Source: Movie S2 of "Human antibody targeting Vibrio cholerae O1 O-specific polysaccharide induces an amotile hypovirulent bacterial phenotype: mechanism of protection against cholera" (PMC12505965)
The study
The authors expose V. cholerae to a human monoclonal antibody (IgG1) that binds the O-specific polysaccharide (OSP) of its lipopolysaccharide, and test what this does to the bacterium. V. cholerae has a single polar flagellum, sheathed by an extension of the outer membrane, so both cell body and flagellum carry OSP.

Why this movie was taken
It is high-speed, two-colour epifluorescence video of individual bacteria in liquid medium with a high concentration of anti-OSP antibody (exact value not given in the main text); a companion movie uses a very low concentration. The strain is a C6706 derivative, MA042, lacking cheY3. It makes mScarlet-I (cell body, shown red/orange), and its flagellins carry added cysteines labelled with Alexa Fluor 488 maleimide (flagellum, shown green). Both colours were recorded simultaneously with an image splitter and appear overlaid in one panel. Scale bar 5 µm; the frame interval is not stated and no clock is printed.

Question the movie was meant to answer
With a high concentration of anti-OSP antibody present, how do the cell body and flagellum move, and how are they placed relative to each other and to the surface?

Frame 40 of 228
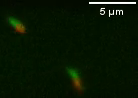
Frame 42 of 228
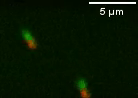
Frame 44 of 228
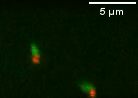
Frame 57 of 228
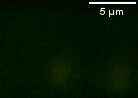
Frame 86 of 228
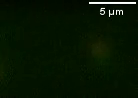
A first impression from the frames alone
One cell loses forward propulsion within a few frames while its neighbour in the same antibody keeps swimming. Seen: the slower cell advances body-first until about frame 62, then makes no further progress along its axis for the rest of the movie. The neighbour keeps looping at about 0.9 µm per frame, and the first cell had been swimming earlier. Inference: gradual antibody coating alone would be expected to slow a cell progressively. An abrupt, cell-specific stop looks more like a discrete event, such as one critical sheath-sheath or sheath-body bridge, a hook collapse, or the motor shutting off. The stop happens out of focus, so identity and the exact frame carry some uncertainty. With two cells and no antibody-free control, antibody is not shown to be the cause.

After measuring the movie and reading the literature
Antibody-exposed cholera cell halts abruptly; neighbour keeps swimming
With antibody against its surface sugar present, one swimming cholera bacterium drops from full speed to passive drift in under about a quarter of a second while a second cell beside it keeps swimming; the paper presents the movie as showing this arrest, so only the timing and the side-by-side contrast are extra.

Three tests this claim needs cannot be run: an antibody-free movie, a count over many cells, and imaging fast enough to see the filament turn. So the stop can be described here, not explained.

A cholera bacterium swims by turning one sheathed flagellum. In Movie S2, 1 of 2 cells loses its drive. I followed it from first to last frame and its neighbour over frames 39-98; they stay separable even when dim. The first cell swims body-first at about 4-5 pixels per frame until frame 59-60, then at 1.9 over frames 60-64 and 0.2 over 64-75, leftward drift removed. The fall takes 2-3 frames, with up to 5 allowed: a quarter of a second or less at the stated 20 frames per second. The neighbour covers about 0.9 µm per frame until it leaves, so its later fate is unknown. For over a hundred sharper frames the first cell only drifts and turns slowly.

Several measurements go against a single clean stop. The same cell was slow at frames 9-22 and 44-49, cut by the lower edge, and sped up again. It crept about 0.7 µm body-first at 84-92 and then backed. The stop is out of focus, and compression freezes much of the picture around the cell at 72-73 and 78-79, though little at 60-66.

In Movie S1, at a tenfold lower dose, the marked cell falls from 4.0 to 0.7 pixels per frame in 2.5 frames, range 1.5-4, and partly recovers later, while others swim past. So 2 of 2 arrests timed are fast, and one is not permanent.

The authors report the event. The legend says the cell 'changes from a swimming state to an arrested state' at 0.025 µM antibody, with flow showing it is not stuck. The discussion says rotation is intermittently or permanently arrested, with no tethering seen and no arrests without antibody. Fig 5 has no single-cell speeds.

The reader's observation is right; the inference is only partly supported. A fast stop excludes a decline over seconds in these two cells. It does not show one critical bridge: a motor stalling once coating passes a threshold would look the same (inference). Earlier work found that Fab binds but does not block motility, which favours cross-linking without saying what is linked.

Verdict: a real, already published event, with a small unreported timing detail resting on two cells.

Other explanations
1. A different, already immotile cell: against, continuous tracks and separate blobs. About 3%.
2. Apparent stop from defocus, swimming along the optical axis, or compression: A is dim over 52-86 and partly frozen by compression at 67-80. Against it as the whole cause: passive drift for over 100 sharper frames. About 5% for the event; about 20% that the true fall is longer than 0.25 s.
3. Spontaneous motor stop, photodamage or hook failure without antibody: a strain lacking cheY3 makes chemotactic stops less expected (inference); the authors report none without antibody but show no control movie or counts. About 12%.
4. Adhesion to the glass: against, steady leftward drift and slow turning. Under 2%.
5. Within the antibody reading: sheath-body bridge, sheath cross-linking, threshold stall, or a fast internal brake such as c-di-GMP with PlzD. Not separable here. The authors saw no flagellum-body tethering.

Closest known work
Nearest opened: PMC12505965 (source, passages). Same event in the same movie. What is left as new is only the measured duration and the neighbour contrast.
PMC7683404 (opened, passages): human anti-OSP antibodies block V. cholerae motility, confirmed at single-bacterium level; Fab binds but does not block; tethering by electron microscopy, sometimes with control antibody too. Differs: no labelled flagellum or timed stop in the passages read.
PMC8092325 (opened, passages): purified F(ab) does not inhibit motility in soft agar. Differs: population assay.
PMC5749738 (abstract only): anti-LPS IgG ZAC-3 immobilises and agglutinates V. cholerae.
PMC9198570 (abstract only): Rhodobacter motor stops are locked stops, a comparison for an abrupt motor-driven stop.

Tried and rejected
Earlier pause of A at frames 15-23 (0.12 px/frame along the axis, then swimming again) as an intermittent arrest: undecided, because the cell is cut by the lower edge and the picture jumps at 23-24, with 71-80% of pixels frame-wide frozen in 19-23 though at most 13% around A. The slow stretch at 44-49 is also on the edge. Residual swimming at 84-92 not accepted, because A is refocusing and moves back afterwards. Splices: a noise-jump test flagged none, but it was not checked on a known splice; frame-difference jumps near 28, 96, 181 and 215 look like compression keyframes (inference).

